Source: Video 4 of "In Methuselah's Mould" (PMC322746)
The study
The article is a journalist's overview of ageing research, not a single experiment. One part covers work in Kenyon's laboratory on the nematode Caenorhabditis elegans, whose normal lifespan is around 20 days, and on daf-2, a gene encoding a hormone receptor similar to those for insulin and IGF-1 in humans.

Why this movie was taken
It is one of four clips, showing normal worms and daf-2 mutants, each at day 1 and day 13 of adulthood. This one shows the daf-2 mutant at day 13. It opens with a blue title card reading "DAF-2(MU150) ADULTS DAY 13"; the caption speaks of a single mutant, the card of adults. The footage is a single view on a yellowish background; no fluorescent marker is mentioned, and the colour is not said to report anything. Magnification, scale, frame interval and playback speed are not given. The day refers to the age of the animal, not to time elapsed in the clip.

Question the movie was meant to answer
What do the appearance and behaviour of a daf-2 mutant look like at day 13 of adulthood?

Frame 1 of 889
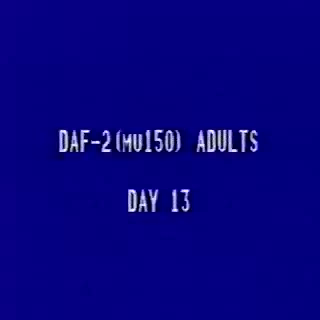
The system is the body of an ageing adult nematode, whose somatic cells no longer divide, so its muscle, neurons and gut must last without replacement. In C. elegans generally, motor neurons excite body-wall muscle on one side while inhibiting the opposite side, and the pressurised, cuticle-bound body bends in travelling waves. The pharynx pumps in bacteria, which the intestine digests. With age, muscle deteriorates, movement slows and tissues lose their order; a wild-type worm at day 13 is well into its roughly 20-day life.

DAF-2 sets the pace of this decline. In other work, the active receptor signals through PI3-kinase and AKT to keep the transcription factor DAF-16/FOXO out of the nucleus. Weakening DAF-2 releases DAF-16, which promotes stress-defence, protein-maintenance and metabolic programmes and can roughly double lifespan. The clip asks whether a mutant at this age still looks and moves like a younger animal, which would mean slower ageing rather than a prolonged frail old age.

No worm is visible yet: the title card gives only the genotype, daf-2(mu150), and age, day 13 of adulthood. Posture, movement and tissue condition therefore remain unknown, and nothing here reports DAF-16 activity directly.

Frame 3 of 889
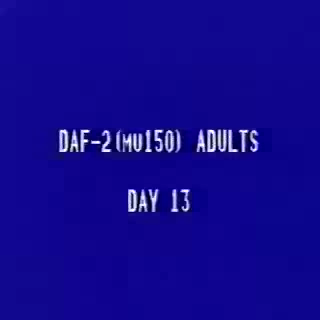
The worms are still out of sight: the title card persists with the same genotype and age, so this interval says nothing about how a day-13 daf-2 mutant moves or how well its tissues have lasted. When an animal appears, spontaneous body bends would show that its motor circuit and body-wall muscle still work together. Stillness would be harder to read, because in other work some daf-2 mutants become inactive even as young adults, so a motionless worm need not be a decrepit one.

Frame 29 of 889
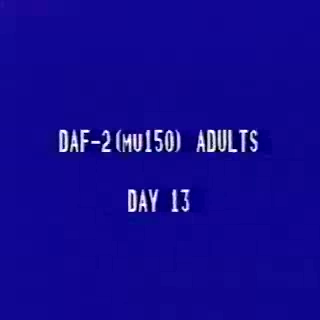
The daf-2 mutants have still not come into view, and the title card is unchanged, so this interval adds nothing about their movement, posture or tissues. The card gives their chronological age, not their physiological age. If this allele stretches adult life about twofold, as reduced DAF-2 activity can in other work, day 13 would fall roughly a third of the way through the mutant's life but well past the midpoint of a normal worm's. That is a prediction for the coming footage to test, not something it has yet shown.

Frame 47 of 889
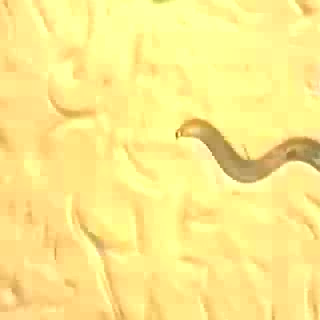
The first daf-2 mutant holds its body in smooth, alternating bends. In crawling worms, such a posture arises when muscle contracts on one side while the opposite side relaxes, with the phase shifting along the body. The cuticle and internal pressure are evidently keeping the body firm: its outline is even, without obvious shrivelling or kinks. The rest of the worm lies out of view.

The visible tip is probably the head, since it is blunt and the tissue behind it is paler, as expected for the pharynx ahead of the denser, granular intestine. The curved furrows around the worm are probably tracks in the bacterial lawn, but cannot be assigned to this animal or dated.

This posture fits well-kept muscle and motor control at day 13, but only one frame shows it, and a resting worm can keep its bends. Active movement is still untested.

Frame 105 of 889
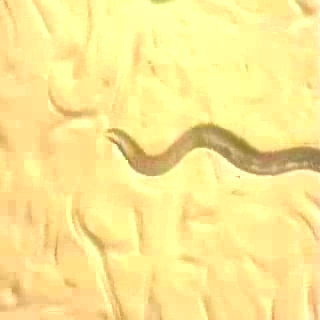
The daf-2 mutant is crawling, so its motor circuit and body-wall muscle still work together at day 13. The leading end first swings to one side and back while the trunk advances only a little. It then pushes on, turns again and forms a new bend, and the trunk follows into the curves. At first the older bends hold still on the surface while a dark landmark inside the trunk slides through them, so the wave must be passing backward along the worm with almost no slip. As the new front bend takes shape, the older bends drift backward about a third as far as the trunk moves forward, so part of the thrust is then lost.

The earlier note called this tip blunt, but it tapers to a fine hook in some postures, so shape is weak evidence. Its independent swinging still suggests a head, probably steered by head motor neurons acting on neck muscle, though a reversing worm leading with its tail is not excluded.

Lasting muscle and neuron function would fit slowed ageing through DAF-16, but speed cannot be judged without a frame interval.

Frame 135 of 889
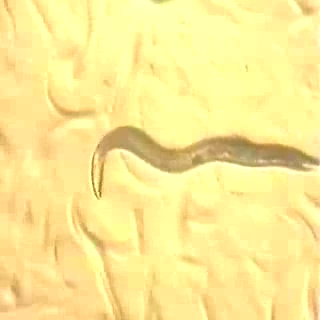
The daf-2 mutant is crawling forward, with its head probably leading and starting each new bend. Neck muscle on one side contracts and curls the front sharply; the trunk follows into that curve while the next bends pass toward the rear. That order fits neurons and muscle relaying the wave along the body.

The newly exposed front is long, narrow and translucent, as expected around the pharynx, whereas the opposite end has just begun to taper into view and is still dark with gut, as a tail would be, though its very tip is not yet clear. This weakens the idea of a tail-first reversal.

Slip has grown: a dark landmark within the trunk moves forward while the bend ahead of it shifts backward over the surface by a comparable amount, leaving a shallow furrow. Much muscle work is therefore lost to slip, perhaps because the surface grips poorly, which need not mean weak muscle. Coordination remains good at day 13.

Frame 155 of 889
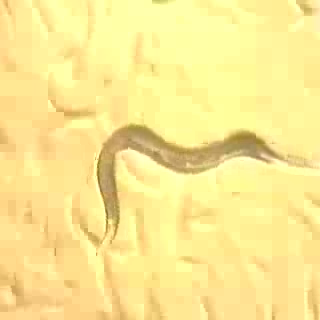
The daf-2 mutant keeps crawling forward, its head reversing its bend while the trunk pushes through the curves already laid down. The head first curls further inward, then extends and sweeps to the opposite side. Neck muscle on the two sides probably contracts in turn under head motor neurons, starting a new bend for the body to relay rearward.

Slip is smaller than in the last interval: the dark landmark inside the trunk moves forward about five times as far as the bends drift backward. The same body can therefore get better traction moments later, which points to varying grip or force rather than fixed muscle weakness.

The rear is now better exposed, and dark gut reaches almost to the end of the narrowing body, as in a tail. The fine pale line beyond it stays on the surface and lengthens as the rear draws away, so it is the worm's track rather than a whip-like tail, and the tail tip itself is not resolved.

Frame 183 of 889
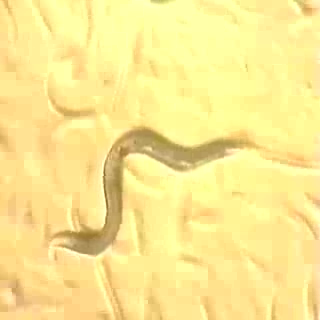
The daf-2 mutant drives its front through a tight turn, then nearly stops. Neck muscle on one side probably shortens strongly to bend the front, and the body follows: the pale region, likely pharynx, passes round the corner and darker gut fills the curve behind it. The dark trunk landmark and the rear move forward quickly at first, then barely at all, while the front bends shift back only slightly.

As the trunk stalls, the tip lifts and then dips the other way. Head motor neurons can steer partly apart from the trunk's wave, so this is probably exploratory head movement, perhaps before a new bend. The slowdown could be an ordinary pause, feeding or fatigue; a held posture this brief cannot tell them apart.

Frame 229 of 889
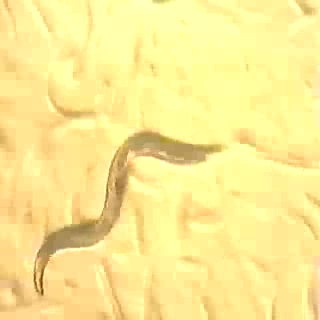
The daf-2 mutant resumes crawling, so its near-stop was brief rather than a loss of drive. The head moves first, swinging to the opposite side and stretching out while the rear barely follows. As the tight turn behind the head opens, the trunk probably straightens and pushes the front outward. The rear then catches up, leaving more track behind it, and the dark trunk landmark slides on past the upper bend.

Once extended, the head swings partly back, then returns to its new direction while the trunk keeps advancing. Head motor neurons are therefore probably still alternating neck muscle on the two sides during thrust, which could serve both sampling of the lawn and choice of path. The trunk takes up a new bend behind the final swing.

Renewed crawling makes lasting exhaustion an unlikely cause of the stall, though it cannot separate feeding from an ordinary pause. Pharyngeal pumping is not resolved. At day 13, this worm can still stop, steer and restart.

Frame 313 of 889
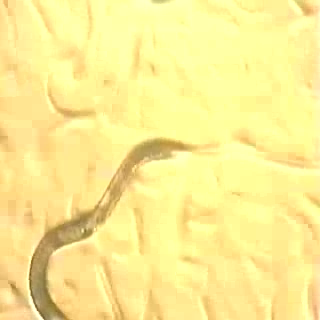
The daf-2 mutant pauses its trunk, tests another heading with its head, then resumes forward crawling. At first the head swings outward and back while the dark trunk landmark and the rear barely move. Head motor neurons can therefore bend the neck without engaging the full body wave, which favours exploratory head movement over a failed push, though the sensory cue, if any, is unknown.

Once the head returns to its earlier heading, the trunk follows it around the front bend and the head passes out of view. The rear advances fairly steadily and leaves more track. Meanwhile the rear bend opens and drifts backward, as expected if contraction is passing tailward with some slip.

A pale patch near mid-body becomes clearer and moves forward with the worm, so it belongs to the animal. It might be uterus or gonad showing between stretches of gut, but no egg or vulva can be identified. This second stop and restart shows that intermittent movement does not mean lost drive at day 13.

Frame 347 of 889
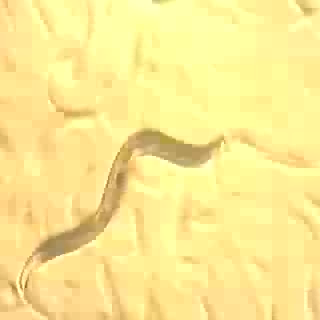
The daf-2 mutant stops its forward crawl and reverses, so at day 13 its motor system can still switch direction. The trunk nearly halts first. Then the dark landmark and the adjoining pale patch travel tailward together, accelerating as the rear pushes out, and the pale front, probably pharynx, slides back into view behind the dark gut.

In C. elegans generally, backward command interneurons such as AVA recruit A-type motor neurons, while the forward circuit and its B-type motor neurons become less active; a similar switch is probably at work here. The tail leads with a fresh bend that leaves its old track, and the bend ahead of it shifts slightly headward. Both suggest contraction now passes from tail to head, the opposite of forward crawling.

The trigger is unknown: the head was out of view, so touch, a chemical cue and a spontaneous reversal all remain possible.

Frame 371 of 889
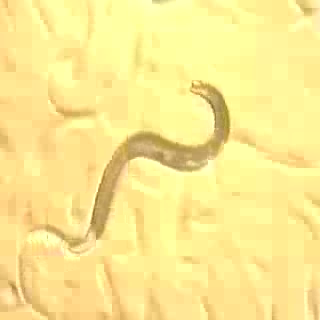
The daf-2 mutant sustains its reversal, so it has more than a momentary recoil at day 13. The dark landmark slides steadily around the upper bend toward the next, covering roughly a quarter of the body length without a pause. The two middle bends stay almost fixed on the surface while tissue passes through them, so slip is now small and the headward wave is well coordinated.

The leading end, probably the tail, leaves its old track and curls into a deep hook that the following trunk fills. Rear body-wall muscle probably shortens strongly on one side, driven by A-type motor neurons. At the other end, the head withdraws along its earlier curve, leaving an empty furrow; a pale segment stays with the retreating gut, as a pharynx should.

The leading tip narrows to a fine point partway through, as a tail would; its blunt, two-pronged look at the end is probably surface film raised beside it. The trailing end is the one that made the exploratory swings, so backward travel remains the likelier reading. Either way, muscle and motor circuit sustain travel in both directions.

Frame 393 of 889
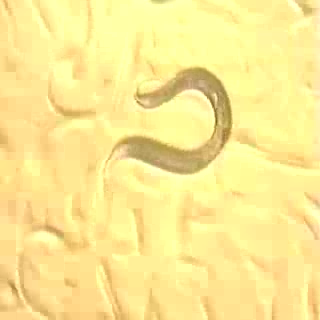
The daf-2 mutant keeps travelling in its new direction for roughly another third of a body length, so its muscle and motor neurons sustain this run without stalling. The dark landmark passes steadily around the lower bend, and that bend barely drifts on the surface, so slip remains small and the wave is still well coordinated.

The leading end first opens its hook and pushes outward, then bends to the opposite side. Muscle on the two sides probably dominates in turn, starting a new bend for the body to relay. The trailing end slides back along its own curve as a translucent segment beyond the dark gut, roughly an eighth of the body length, and its finest last part merges with the furrow it leaves.

That long clear segment fits a pharynx, and it belongs to the same end that made the earlier exploratory swings, so this is very probably still a reversal. The leader's blunt outline counts for little against this, because a bright rim of surface film wraps its tip. Sustained, two-way locomotion at day 13 does not depend on the choice.

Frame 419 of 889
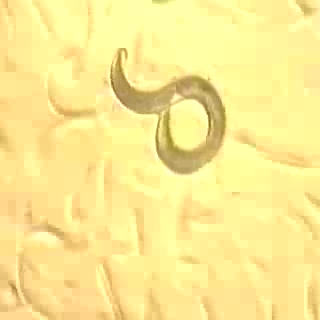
The daf-2 mutant ends its backward run by folding its probable head round to touch its own flank, the closed posture of an omega turn. The pale front leaves its old furrow, sweeps quickly inward and meets the body, then stays there. Meanwhile the pale mid-body patch keeps moving tailward but slows, and the leading end extends as a fine hook. In C. elegans generally, long reversals often end this way, reorienting the animal (PMC3614513). Neck and anterior muscle probably contracts strongly on the ventral side, driven by neurons such as SMD and RIV.

The patch lies on the inside of the coil, where the vulva would sit if this is a ventral bend, though no vulva is resolved.

The folding end shows a rounded tip on a long translucent front, while the other end thins to a hooked point, as head and tail should, so the run into this turn was very probably a reversal. Whether the worm exits on a new heading is not yet shown, but at day 13 its body still bends deeply without visible kinking.

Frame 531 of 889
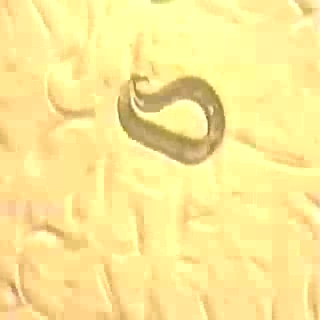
The daf-2 mutant holds its omega-turn coil almost still, then begins to crawl forward again within it, so at day 13 its motor circuit can chain reversal, deep bend and forward restart. As the worm restarts, the pale mid-body patch moves headward round the upper bend while the tail withdraws along its own track, so thrust has reversed again. Forward command neurons such as AVB, with B-type motor neurons, have probably taken over.

The head slides along its own flank, bends away and stretches out, then swings back and advances beside the tail. Neck muscle on opposite sides probably dominates in turn. The front now points roughly where the tail pointed, close to an about-face; its tip appears to curl across the tail's end, where the two are hard to separate. The body still forms a closed loop, so the turn is not yet complete.

The long, translucent extending front fits a pharynx and the thin withdrawing end a tail, which supports the reading of the earlier run as a reversal.

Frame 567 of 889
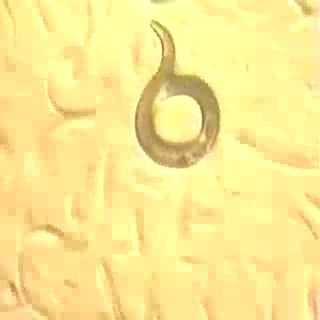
The daf-2 mutant starts to break out of its coil by driving its head across its own tail. The head first extends, then curls back the same way as the coil and meets its flank, while the trunk barely moves. It then straightens past the tail and pushes outward quickly, with the neck bending opposite to the coil. Muscle on the formerly stretched side, dorsal if this was a ventral omega turn, probably now dominates in the neck, giving the forward wave a fresh bend to relay.

Behind it, the trunk rounds into a nearly even ring, with no visible kink. The pale patch and a dark spot just ahead of it move headward around that ring, and the thin tail draws inward, so the trunk is following rather than the neck merely stretching. A coil caused by stuck or uncoordinated muscle would be less likely to open this way. Most of the body has yet to leave the ring.

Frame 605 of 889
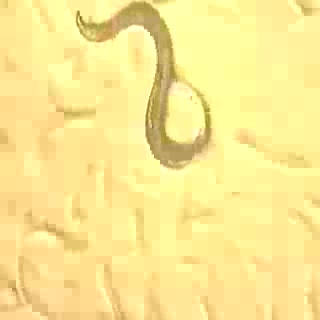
The daf-2 mutant threads most of its body out of the coil and rebuilds a crawling wave, so at day 13 it can follow a deep turn with coordinated forward thrust. The head pushes past the tail and curls to the side opposite the coil; the trunk then fills this new bend, which holds nearly still while the head tip hooks back the other way. Neck muscle on the two sides has probably dominated in turn, with stretch-sensitive B-type motor neurons relaying each bend rearward.

The tail slides away from the crossing point around the old ring, leaving little more than a thin edge that is probably mostly furrow. The loop meanwhile narrows to a teardrop and pulls inward, baring a pale crescent behind its lower bend, so some thrust is lost to slip. The rear slows as the head makes its last swing, and part of it has yet to leave the loop. Smoothing by compression hides the pale patch, so its progress cannot be followed to the end.

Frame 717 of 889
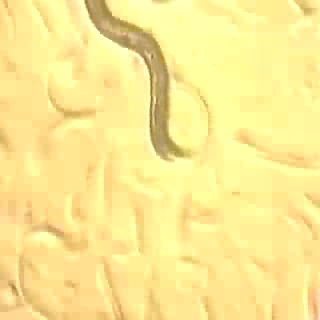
The daf-2 mutant leaves its coil and crawls away along its new heading, so the deep turn ends in travel rather than a locked posture. The head unhooks and passes out of view early, and thicker, darker trunk then follows. Behind it the upper bend opens and drifts tailward, feeding length into the advancing front. Contraction is therefore probably still passing backward, but with considerable slip, because trunk tissue moves forward only about as far as the bend drifts back. The rear clears the rest of the loop quickly and then only creeps along its lower bend.

The empty loop confirms that its thin far edge was a furrow.

The rear now looks blunt and forked. The darker prong hardly moves as the paler tip draws forward, so it may be furrow wall rather than tail. No whip-like tail is resolved here, but the leader is the same end that explored before the reversal and opened the coil, so this is very probably head-first crawling. Coordinated movement at day 13 stands either way.

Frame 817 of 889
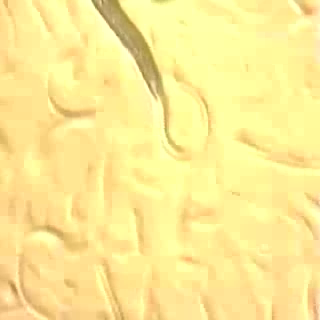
The daf-2 mutant carries on along its new heading and speeds up, so at day 13 the slow creep after the coil was not failing drive. Its rear barely advances at first, then draws away faster and faster. The S-bend ahead of it flattens and shifts sideways. Trunk muscle is therefore probably easing out of the old curve, though whether a new bend is forming toward the unseen front cannot be told. The rear, by contrast, slides out along its own furrow, so slip is small there and the rest of the body is probably pulling it.

The darker prong of the "fork" stays behind as the body leaves, confirming it as furrow wall. The rear narrows from dark gut to a short pale streak. That would suit a tail ending just beyond the gut better than a long pharynx, in keeping with head-first travel, although the streak lies against the furrow wall and a whip-like tip is still unresolved.

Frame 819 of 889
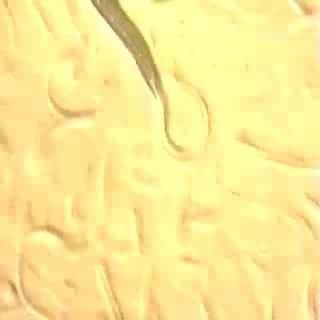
The daf-2 mutant probably keeps sliding forward along its own furrow, but only slightly over these two frames. The pale streak at its rear shifts a little toward the trunk, while the outline of the trunk ahead stays almost exactly in place. Tissue moving through a fixed outline would mean little slip, with the rear still being drawn along by muscle farther forward. The step is too small to show whether the earlier speeding up continues, and no new bend forms in the part of the body still in view.

The pale streak lies between two dark edges, so it could be light caught between tail and furrow wall rather than the tail itself, and it is weak evidence for which end is the tail. Nothing here changes the reading of coordinated movement at day 13.

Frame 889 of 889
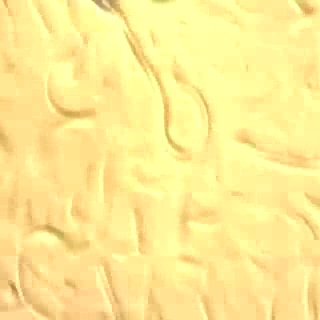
The daf-2 mutant crawls almost out of view, still moving forward at day 13 but slowing. Its rear slides quickly up its own path at first, then creeps, leaving a two-edged furrow that stays in place. The body is therefore still following its own track, with the rear probably drawn along by muscle farther forward. Whether the worm is pausing, steering or feeding cannot be told with the front hidden.

The pale streak travels with the rear, so my suggestion of light caught against the furrow wall now needs a moving fluid edge; a tail tip remains plausible but unproven.

Overall, this animal crawled, stopped, restarted, very probably reversed, and escaped a tight coil, so its neurons and body-wall muscle remain well coordinated. That fits slowed ageing through released DAF-16. However, one worm cannot establish it without the wild-type clip, and neither DAF-16 activity nor lifespan is measured here.

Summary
A crawling nematode moves by contracting body-wall muscle on one side while the opposite side relaxes. Motor neurons pass these bends along a body kept firm by cuticle and internal pressure. In other work, weakened DAF-2 signalling frees DAF-16/FOXO, whose stress-defence and protein-maintenance programmes slow the decline of such tissues.

Times are frame numbers, because no frame interval is given. After the title card, the mutant appears by frame 47 and crawls, very probably head-first, through frames 105–183. It nearly stops, then restarts by 229, and pauses and resumes again by 313. By 347 it has switched direction, very probably reversing, and it keeps going to 393. By 419 it has folded into an omega-like coil, which it holds almost still before creeping forward inside it by 531. The leading end crosses the body and pushes out of the ring by 567, most of the body has followed by 605, and the worm leaves on a new heading by 717. It is nearly out of view at 889.

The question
The movie answers partly. At day 13 this daf-2 mutant has a smooth, firm outline without visible shrivelling or kinks (frames 47, 135, 567). It moves spontaneously: it crawls (47–155), stops and restarts (183–313), changes direction (313–393) and escapes a tight coil (419–717). Its neurons and body-wall muscle therefore still work together, which would be consistent with slowed ageing.

The companion wild-type clip at the same age looks very different: its caption says one worm is dead, and the other stays folded on itself while mainly its front end creeps. In the day-1 clips, both wild type and mutant crawl across the field, so the day-13 mutant looks much closer to them. The answer is still limited, because each clip shows only one or two worms, playback speed is unknown, and pumping and fine tissue order are not resolved. Slow movement can also reflect behaviour rather than ability: another daf-2 allele lingers on food (PMC4656132). Lifespan and DAF-16 activity are not measured.

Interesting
First, the worm chained an apparent reversal, coil and new heading (313–717). This could mean the circuits for escape or local search stay intact with age. I am confident of the sequence and fairly confident of head-tail identity, because the end that explored and carried the long clear front can be followed through the coil; the trigger is unknown. Tracking many mutant and wild-type worms at both ages, with AVA and AVB calcium imaging, would test it.

Second, slip varied over short stretches of footage: almost none at 47–79, substantial at 105–135, where bends drifted back about as far as the body advanced, and small at 135–155 and during the run at 347–393. Changing surface grip or muscle force could explain this. I am fairly sure of the change, not its cause. Tracking slip on uniform agar without bacteria, alongside muscle calcium imaging, would separate them.

Third, a pale mid-body patch travelled with the worm (313–531) and lay inside the coil, where a vulva would sit in a ventral turn. It may be an emptied uterus or gonad, but this is a guess. High-resolution DIC imaging with a vulval marker, plus egg counts, would identify it.

